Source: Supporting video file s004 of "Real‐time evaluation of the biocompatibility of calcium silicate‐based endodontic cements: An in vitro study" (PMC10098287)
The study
The authors culture human periodontal ligament cells, taken from extracted healthy third molars of 18-25-year-old patients, in medium conditioned for 3 days by set disks of dental sealer or repair cements. They follow cell number, area covered, cell death and shape by live imaging, with unexposed cells as negative control.

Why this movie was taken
It is one of the videos of these cells cultured with cements. Neither the caption nor the frames name the cement, so the treatment is unsure; an unexposed control cannot be excluded. Single panel, IncuCyte S3, 10x objective, grey transmitted-light image of cells in a 96-well plate. A small green signal can appear; the paper text does not say what it reports. Images were recorded every 3 h; the printed clock runs from 0 d 0 h to 5 d 0 h. Scale bar 400 µm; field 1.75 x 1.29 mm.

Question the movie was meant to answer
Do the number, coverage, shape and survival of the cells change over 5 days in the test medium, and if so how and when?

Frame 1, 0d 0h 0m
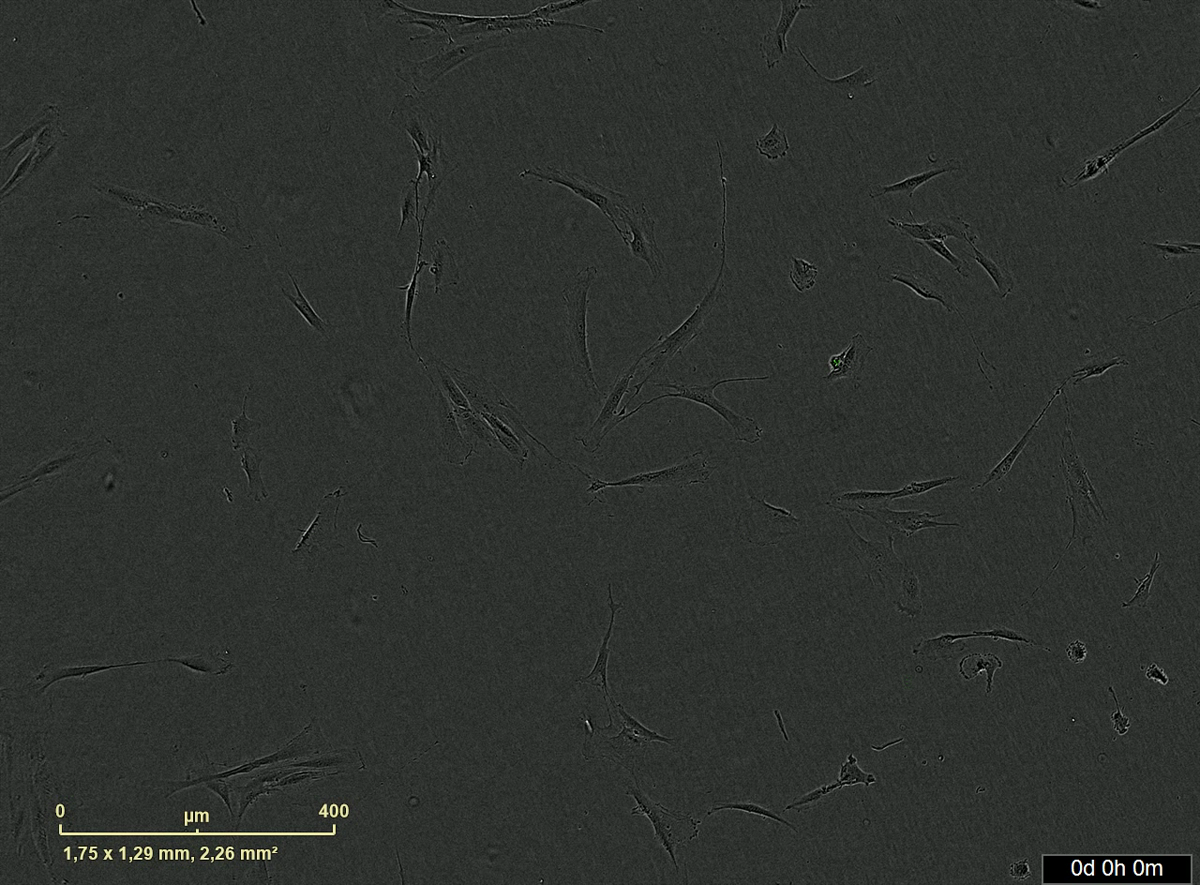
Human periodontal ligament cells are the fibroblast-like population, including some progenitors, that in the body anchors tooth root to bone, making and remodelling collagen. On plastic they attach through integrin-based adhesions, pull themselves into spindles with actomyosin, crawl, and divide until they meet as aligned sheets. Calcium silicate cements release calcium and hydroxide as they set, along with other soluble components. Conditioned medium therefore tests whether these leachates let the cells keep adhering, spreading and dividing, or instead make them retract and die. Which cement was used here, if any, is not stated.

At time zero the population is sparse, with several dozen cells leaving most of the surface bare, so there is ample room for growth. Most cells are attached and polarised: flat bodies taper into processes, one trailing a thin extension well over 100 µm long, probably a tail left by migration. Some touch end to end or lie in small parallel groups. A minority are small, compact and ruffled or rounded, which could mean incomplete spreading, retraction or early injury; a single frame cannot separate these. One compact cell carries the fluorescent signal, but because its marker is unspecified, I would not call that cell dead. Overall, the culture starts adherent and mostly well spread, though uneven.

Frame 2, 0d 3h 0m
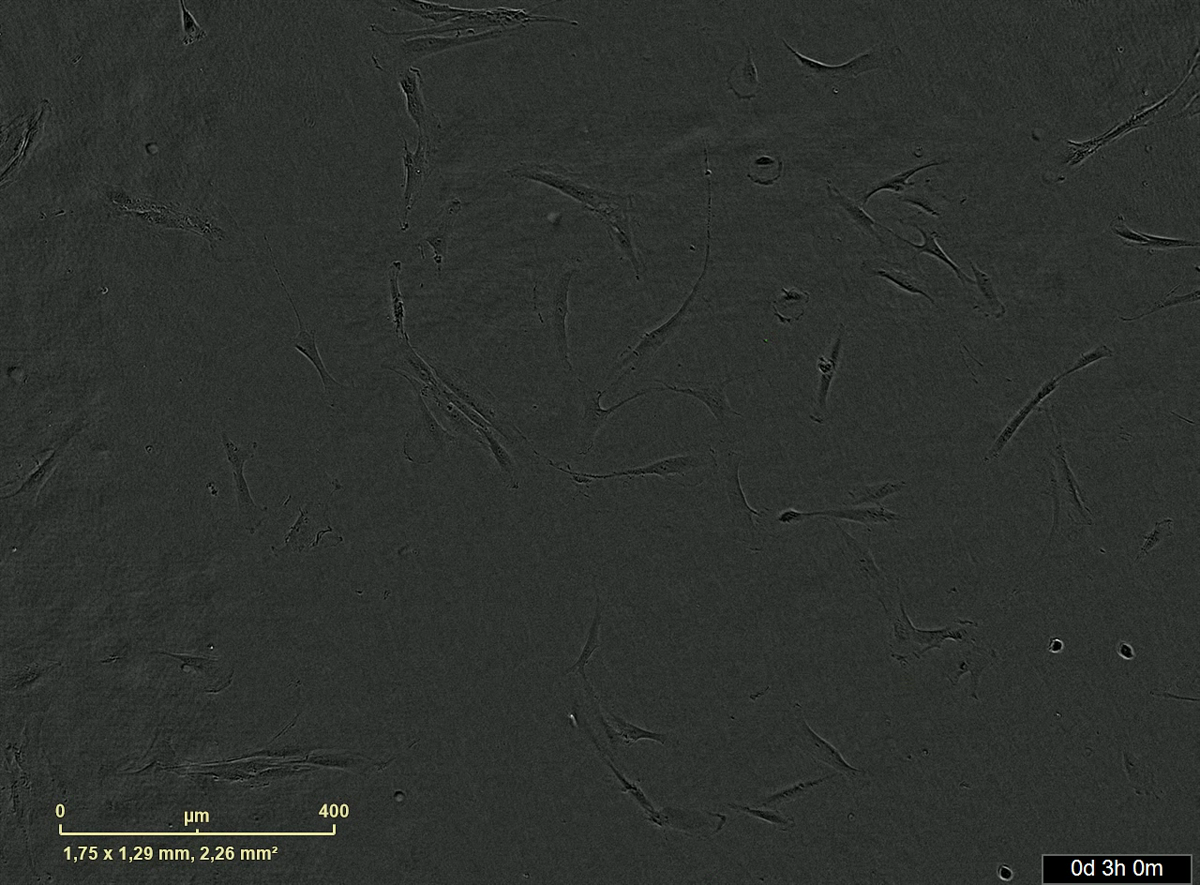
Over the first 3 h most cells stay anchored and keep remodelling their adhesions and cytoskeleton, so there is no widespread early retraction. The compact cell that carried the fluorescent signal has stretched into a bipolar spindle with a granular lump, and its signal is no longer evident. That argues against it having died, though the lump could be attached debris or a neighbouring fragment. Two of the compact, ruffled cells now have a thin rim around a dense centre, consistent with actin-driven lamellar spreading, so at least part of that minority was probably still settling. Three others, near the sparsest corner, have instead become smooth, tight and rounded. They might be dying or weakly attached, or rounding for mitosis, but no daughters are visible yet.

Elsewhere, spindles reorient and shift their contacts, as migrating fibroblasts do. Number and coverage show no clear change; the softer contrast makes small differences in spread area unreliable.

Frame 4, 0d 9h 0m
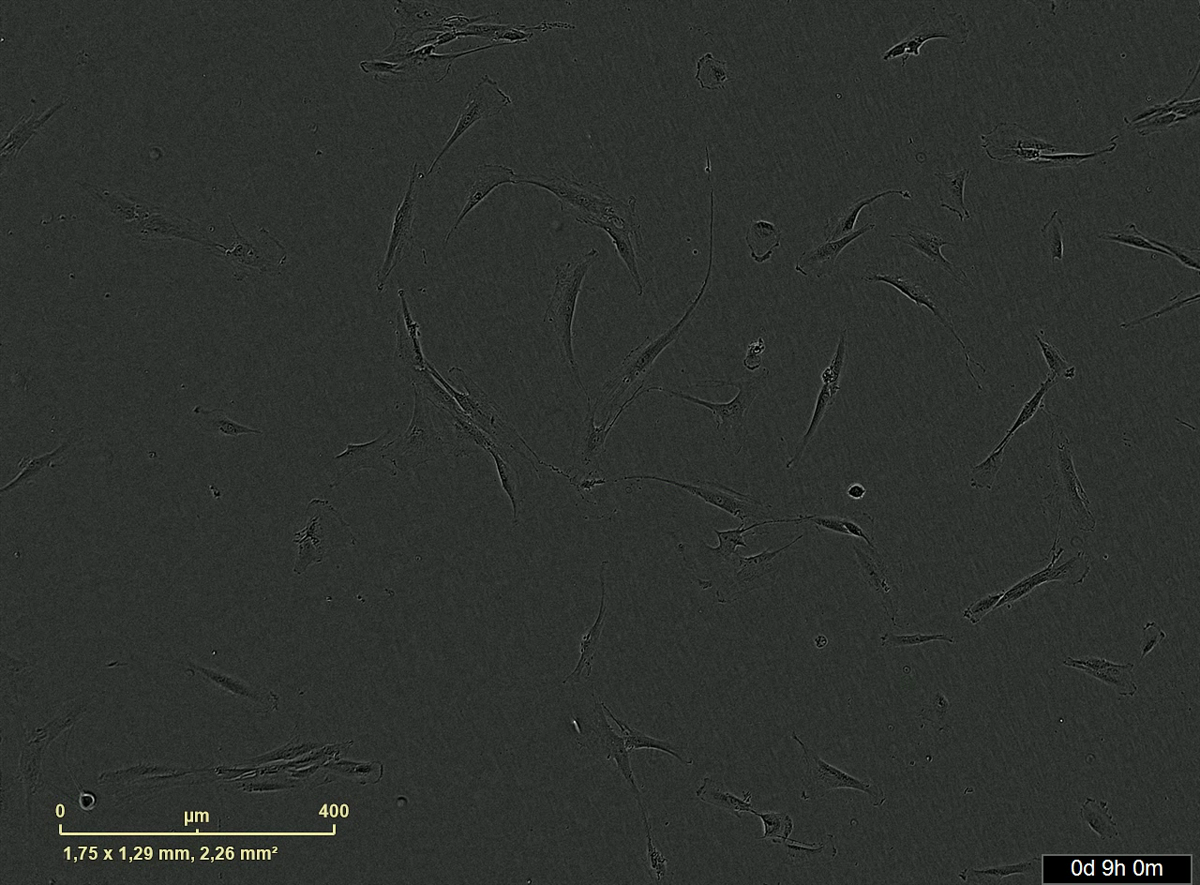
The cells remain adhesive and motile at 9 h, with no spreading wave of retraction. All three smooth, rounded cells from the sparse corner appear to have flattened: by proximity, one became a spindle at the field edge, while the neighbouring pair lost their round outline and now lie as a flat cell and a small, still compact one. My earlier option that they were dying now looks unlikely. Late settling or recovery after mitosis both fit, and at 3 h sampling identities are not certain.

The cell cycle is probably running too: beside the group near the top, two small, bright round bodies, each about 15 µm wide, touch at 6 h where none lay at 3 h, and by 9 h small flat cells lie there instead. That is the expected look of newly divided daughters, though their split was not caught and a fragmenting cell is a weaker alternative.

On the sparser side, one cell stretched into a curved tether, then pulled in as a short spindle, as expected when actomyosin contraction frees a trailing adhesion. The longest tail, by contrast, still holds. Two other cells are now freshly rounded, one apparently from a compact, attached cell; mitosis or weakening attachment could explain this. Coverage shows no clear gain or loss yet.

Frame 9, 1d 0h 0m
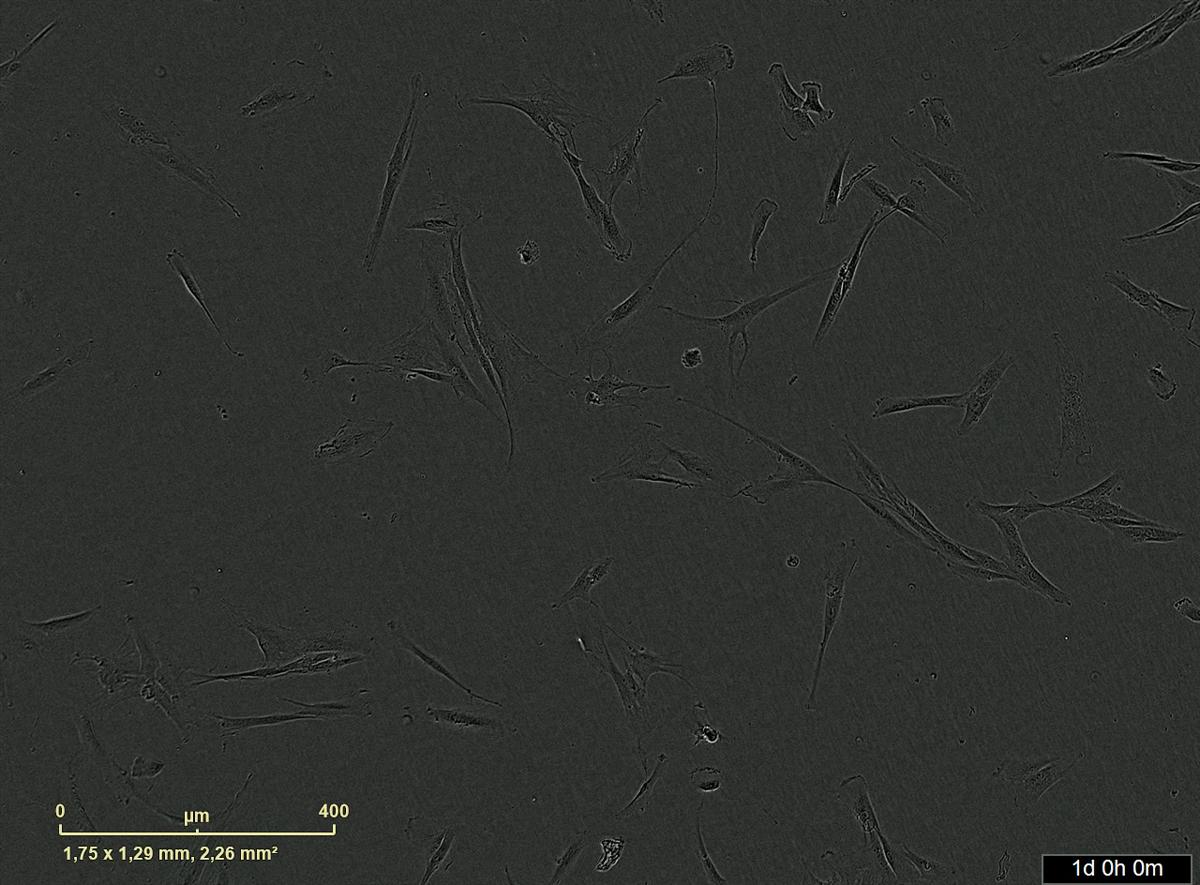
The cells are still crawling and rearranging their contacts, and are now building longer-lived alignments, so the medium has not shut down adhesion or motility by 24 h. On the denser side, single spindles have joined end to end and side by side into a diagonal stream that was recognisable by 18 h and then lengthened. Contact guidance between neighbours, with N-cadherin-type junctions, probably underlies this. Other contacts are brief: the long-tailed cell touched a branched neighbour at 15-18 h and then separated, keeping its tail.

One cell that was round at 9 h had lost that shape by 12 h; the other is still compact but beginning to draw out. A bright adjacent pair at 18 h looks like late mitosis, and a second cell that is rounded at 18 h is followed at 21 h by two compact cells side by side. Some division is therefore likely, though sampling every 3 h misses cytokinesis. Net growth has begun: the covered area rises from about 13% to 17% of the field.

A few cells stay compact. One rough body remains round from 18 to 24 h, longer than mitosis normally takes, yet it shifts some 70 µm in the last 3 h, so it may be a weakly spread, crawling cell as well as a dying one. Others look similarly granular, but they are scattered rather than spreading.

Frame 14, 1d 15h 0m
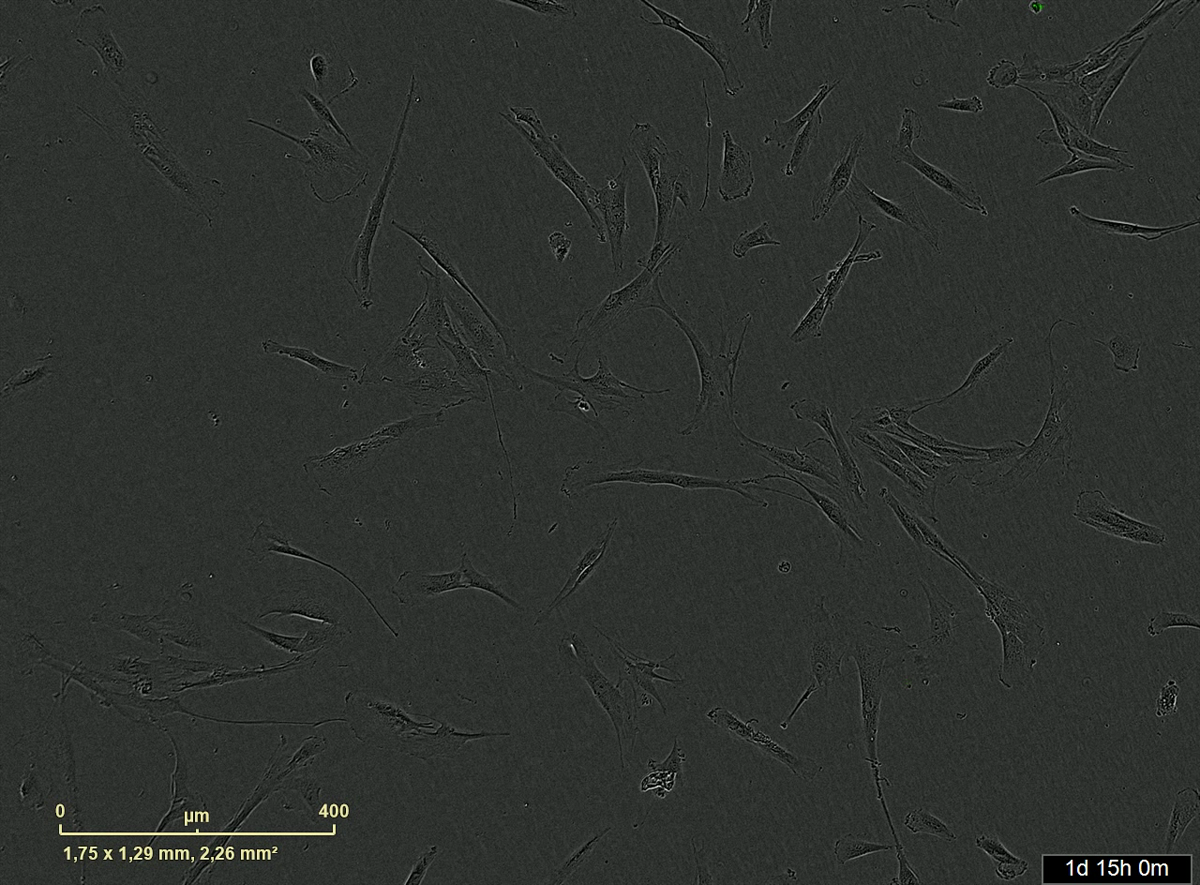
The cells are still crawling strongly, but their groupings are more temporary than I suggested: the diagonal stream loosens and by 1d 15h has split into a compact fan of spindles and a separate lower strand. Adhesions between neighbours therefore seem to turn over while migration continues.

One isolated spindle shows this well. It climbs to the stream by 1d 6h, spreading its front while its rear stays anchored by a tail over 150 µm long. By 1d 12h the tail is bent and drawn into a tether of roughly 250 µm, and by 1d 15h a flat cell lies at the bend with a rear of only about 100 µm, so the tether has broken or been taken up. The earlier long tail ends differently: it is still joined to its cell at 1d 3h, but by 1d 15h nearly 200 µm of it stands alone in its old place while the body has moved on. It was shed rather than retracted; fibroblasts are known to leave substrate-bound membrane tracks drawn from retraction fibres [PMC10431708].

A compact, granular cell also apparently stretches into a spindle by 1d 6h, so that look alone does not mean death. Another rough clump persists and travels with neighbouring cell material, so it is probably being dragged. A single fluorescent object stays put at the field edge; its meaning is unknown.

Wide bare areas remain, but covered area has grown from about 17% to 22% of the field, without widespread loss.

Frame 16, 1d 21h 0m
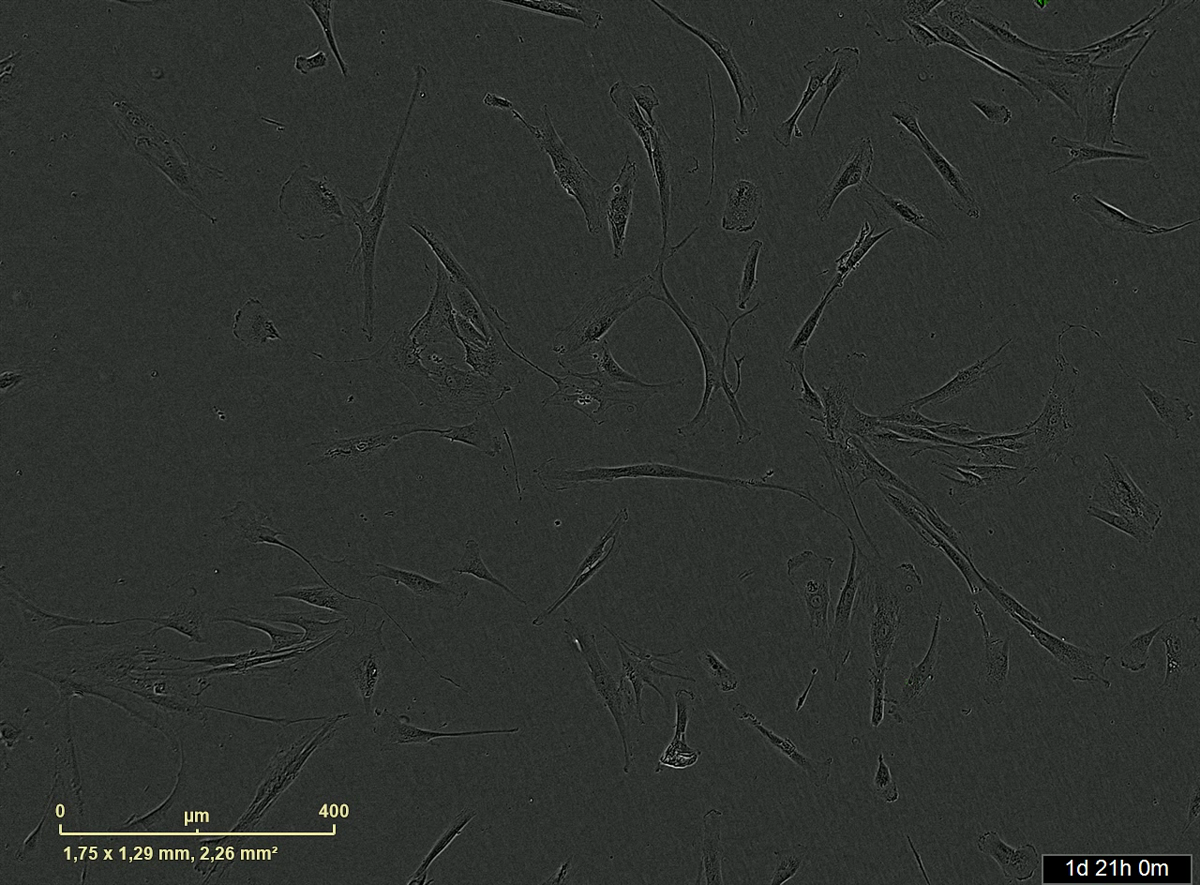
The cells are cycling through protrusion, rear release and re-contact, so actomyosin and adhesion turnover still work near two days. Below the stream, one cell spreads a broad front at 1d 18h while a beaded tail stays anchored behind it; by 1d 21h the tail is short and blunt, with a compact cell now separate beyond it. A neighbour advances roughly 90 µm, and a small thin piece remains near its former rear, probably torn off where adhesions failed to release.

That neighbour also reaches a round granular body that had stayed put until 1d 18h, and which now overlaps it near the nucleus. It may be carrying or engulfing debris; periodontal fibroblasts are known phagocytes, but uptake cannot be shown here. The persistent rough clump now has an elongated process, favouring material attached to a living cell over a free dying body.

The fan and lower strand have rejoined, so the stream's split was reversible. Covered area edges up to about 23% of the field, well above the 13% at the start.

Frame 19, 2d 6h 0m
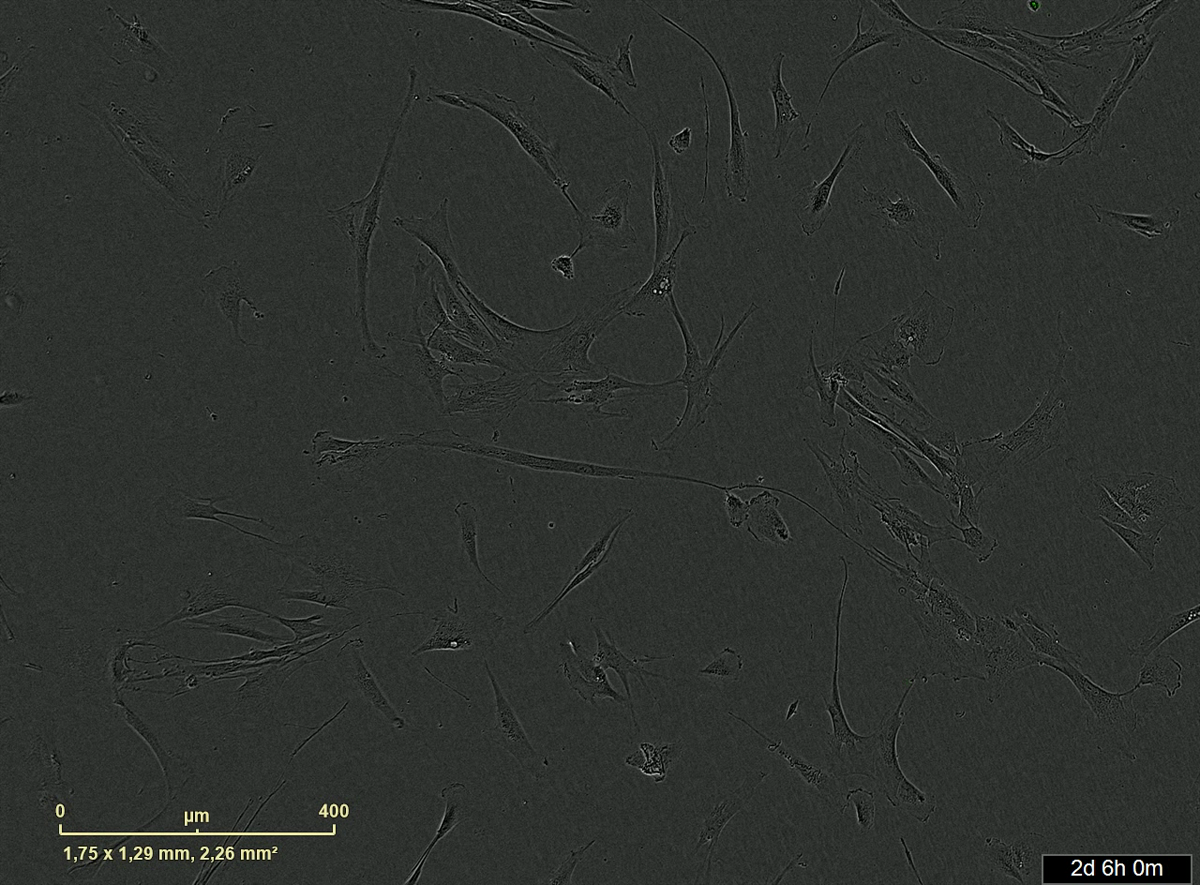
The cells are still dividing and migrating, and one division is now well supported: a single spindle shortens by 2d 0h, two small round cells sit in its place at 2d 3h, and by 2d 6h they have parted, one flattening while the other stays compact on a thin process. Cell-cycle progression and post-mitotic re-adhesion therefore still work, although one division barely changes number or coverage.

The long central spindle lengthens and meets a cell at its far end, so the apparent fibre is probably several cells joined end to end. A compact cell crawls down to it, trailing a thread, and passes beneath, while a flat cell arrives from below.

The rough clump now stands free, after its companion fanned out and apparently crawled off. That weakens my view of it as part of a living cell; a dying body or debris is likelier.

The diagonal stream loosens again, its spindles giving way to broader, ragged lamellae, probably renewed spreading rather than retraction.

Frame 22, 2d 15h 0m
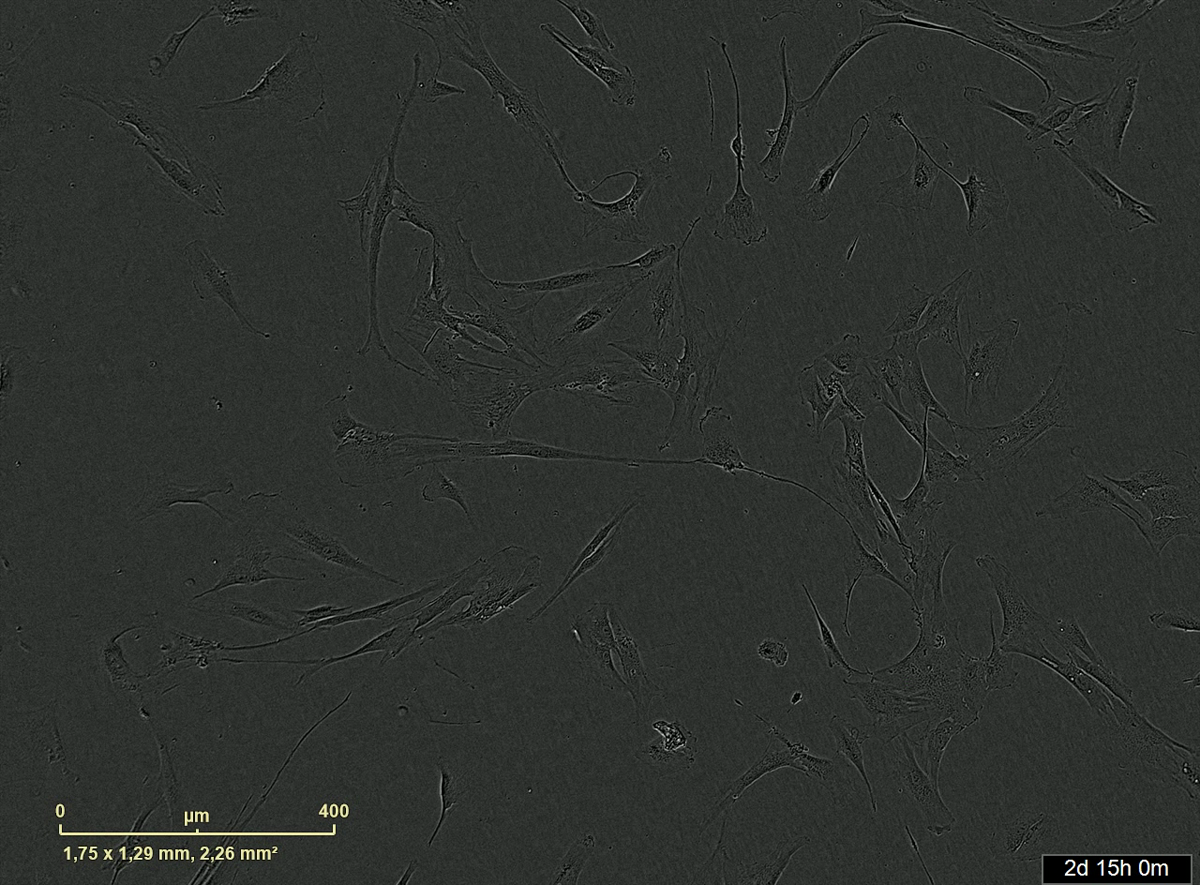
The cells are linking into larger networks while still turning over their contacts. Below the stream, separate spindles and tailed cells have gathered by 2d 15h into a broad, flat group whose curved margins arch around bare spaces. Such arcs are expected where actomyosin pulls cell edges taut between adhesion sites. At the opposite side, the lower parallel bundle lengthens as neighbours join its end and spread a ruffled front.

The two compact cells under the central fibre part by 2d 9h: one elongates and leaves, while the other inserts as a node and sends out a lamella. This supports a chain of cells rather than one cell.

The probable daughters also recover. One spreads against a neighbouring spindle into a curved lamella; the compact one is no longer evident and has probably flattened among cells below. The rough clump again has thin lamellar material beside it, so its attachment to a living cell remains unresolved. Covered area, about a quarter of the field, has nearly doubled since the start, so the population is growing, though wide bare areas remain and no spreading death is visible.

